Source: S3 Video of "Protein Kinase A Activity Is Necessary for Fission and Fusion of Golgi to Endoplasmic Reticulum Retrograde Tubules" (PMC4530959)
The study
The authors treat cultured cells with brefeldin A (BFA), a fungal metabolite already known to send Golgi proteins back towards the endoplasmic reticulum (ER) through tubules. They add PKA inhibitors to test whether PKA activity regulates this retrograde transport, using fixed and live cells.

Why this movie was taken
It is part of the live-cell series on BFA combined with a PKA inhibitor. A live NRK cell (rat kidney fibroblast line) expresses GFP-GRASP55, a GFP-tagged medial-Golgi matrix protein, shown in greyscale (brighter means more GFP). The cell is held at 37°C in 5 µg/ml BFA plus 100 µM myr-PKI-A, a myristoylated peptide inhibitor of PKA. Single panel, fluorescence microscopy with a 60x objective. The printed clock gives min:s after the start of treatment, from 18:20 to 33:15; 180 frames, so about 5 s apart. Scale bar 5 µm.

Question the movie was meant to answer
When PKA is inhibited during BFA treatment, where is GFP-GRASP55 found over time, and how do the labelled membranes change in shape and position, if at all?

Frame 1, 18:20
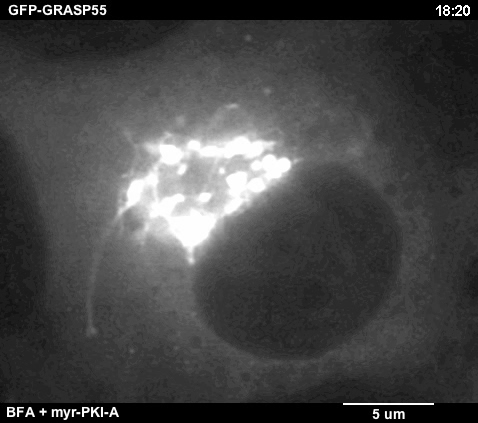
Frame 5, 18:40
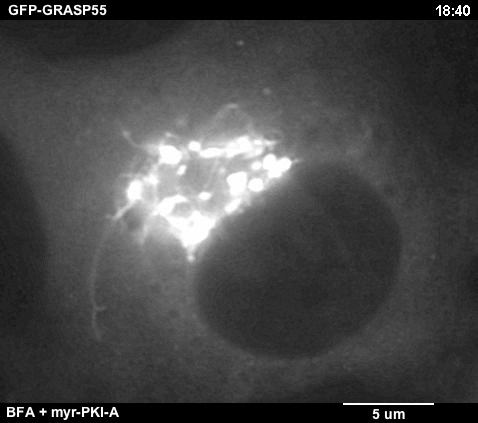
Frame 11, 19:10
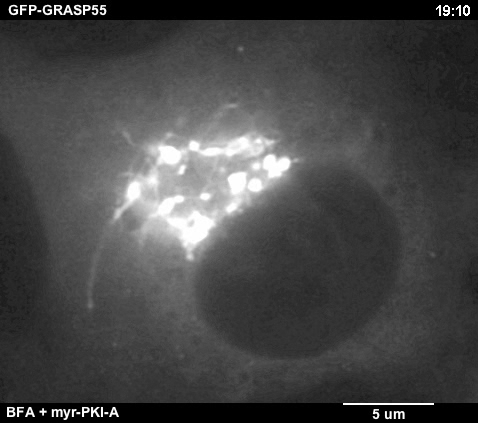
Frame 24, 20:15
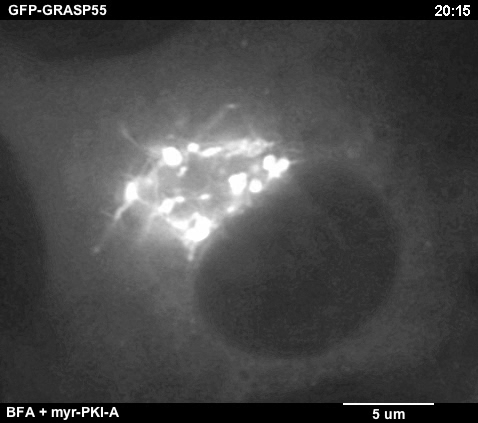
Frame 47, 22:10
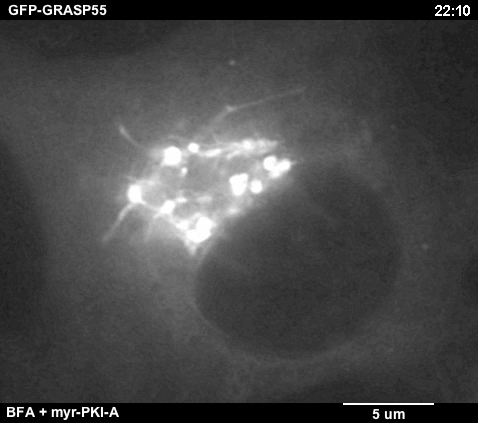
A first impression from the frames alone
Tubules keep forming and withdrawing for 15 minutes, but no parent body drains. Frames: tubules up to about 8 µm grow, branch and retract from 18:20 to 33:15. The large bodies keep their places, and no ER network or complete nuclear rim appears. Known: in many BFA-treated cells, tubule fusion with the ER is followed by rapid loss of Golgi membrane. In the companion BFA-only movie this reporter disperses by 9:25. Inference: PKA inhibition may leave tubulation intact and block a later step such as tethering, fusion or flow into the ER. This marker cannot separate those steps.

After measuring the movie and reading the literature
Golgi tubules move but the Golgi stays put
In one cell given a blocker of the enzyme PKA, thin Golgi tubules grow and shrink while the main Golgi bodies stay in place and do not collapse as they do with brefeldin A alone, which is the source paper's own central result.

Brefeldin A makes the Golgi throw out tubules that normally carry its contents back towards the ER or its exit sites, after which the Golgi collapses. The first reader saw that, with a PKA inhibitor, tubules keep forming and withdrawing for 15 minutes while no parent body drains.

What fails comes first. Drainage of the large bodies cannot be tested: they are clipped, the frame mean is held constant, and the grey scale jumps between frames 97 and 98. All four elements that stay unclipped late in the movie lose contrast. A kept body nearby stays sharp, which argues against uniform defocus, but merging and local defocus remain open. The cause and the blocked step are also untested here: there is one marker, no ER label and no inactive peptide.

What holds, in this one cell: two of three followed tubules extend and withdraw, and the third stays. Three of four tracked bodies keep their places to within half a micrometre; the fourth track failed. The Golgi region's share of signal is 0.40 at both ends. I saw no ER network.

Across movies, the Golgi does not collapse in 4 of 4 inhibitor movies, counting this one, and collapses in 2 of 2 with BFA alone. A contrast index halves in S1 and falls fourfold in S6, but falls by about a sixth here. S5 dims, so the block may be incomplete. Repeated cycling was not seen in the other three inhibitor movies: S2 and S5 show one extension each with later shortening, and S7 is too short. My automatic tip counts failed on a case I could see, so these are readings by eye.

The inference of intact tubulation and a blocked later step is the source paper's own, and the paper goes further. It describes repeated extension and retraction, cites this movie for no redistribution, and infers blocked fusion. Fig 6 shows the same experiment, and S3 Fig shows early tubules with GRASP55. Washout and re-addition separate two steps: tubules are cut within 2 minutes of washout, and cut tubules persist when inhibitor returns. The reader omitted fission. The response is not uniform: several myr-PKI-A cells in S9 Fig are dispersed, and the text gives about 80% inhibited and 25% with tubules.

Verdict: a genuine effect, overstated on drainage, and the central finding of its own paper. Only the fading of small elements is left, and its cause is unknown.

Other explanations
1. Strong slowing, not a full block: 25%, overlaps the main reading. For: 4 of 4 readable elements fade, S5 dims; delay at 10 uM H-89. Against: total Golgi share flat.
2. GRASP55 stays while membrane and enzymes leave: 8%. Against: GalT-YFP stays in S7 (one cell, 3 min); Man-II stays at 60 min (Fig 1).
3. Cell-to-cell spread in BFA timing: 7%. For: one BFA-only cell per marker; mixed response in S9 Fig F. Against: BFA alone disperses the Golgi in the cells shown at 60 min.
4. Display scaling hides loss: real for partial loss, not for collapse, which the same index detects in S1 and S6.
5. Off-target inhibitor effects: reduced by several inhibitors, PKC controls and 6-MB-cAMP, not excluded.
6. Changed microtubule-driven motion causing withdrawal: proposed by the paper, untested here.

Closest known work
PMC4530959 (opened): the source paper. Same movie and observation; its explanation goes further (fission as well as fusion). Left as new: only the fading of small elements, of uncertain cause. It cites earlier HeLa work (its ref 34) in which H-89 blocked BFA-induced redistribution, without tubule accumulation; seen only through its text.
PMC8424950 (opened, passages): PKA activity linked to KDEL-receptor retrograde traffic and Arf1-dependent Golgi tubules in HeLa; different cargo, no accumulated BFA tubules in the passages read.
PMC4976911 (opened, passages): Rab1b at the ER-Golgi interface with BFA; no PKA block in the passages read.
PMC4213061 (abstract opening only): PLD2 inhibition blocks low-temperature Golgi tubules but not BFA-induced ones; concerns formation.

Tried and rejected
Absolute brightness: frame mean is constant and the scale jumps at 97/98. Nearest-maximum blob tracking: hopped to brighter neighbours. First automatic tip detector: stuck on the tubule base. Second detector: also failed, missing the plain withdrawal of the left tubule in S3 and giving false reversals in S2, so its counts are discarded and kymographs were read by eye. Flat Golgi share as proof of no drainage: bodies are clipped. Four searches found no independent repeat of this experiment.

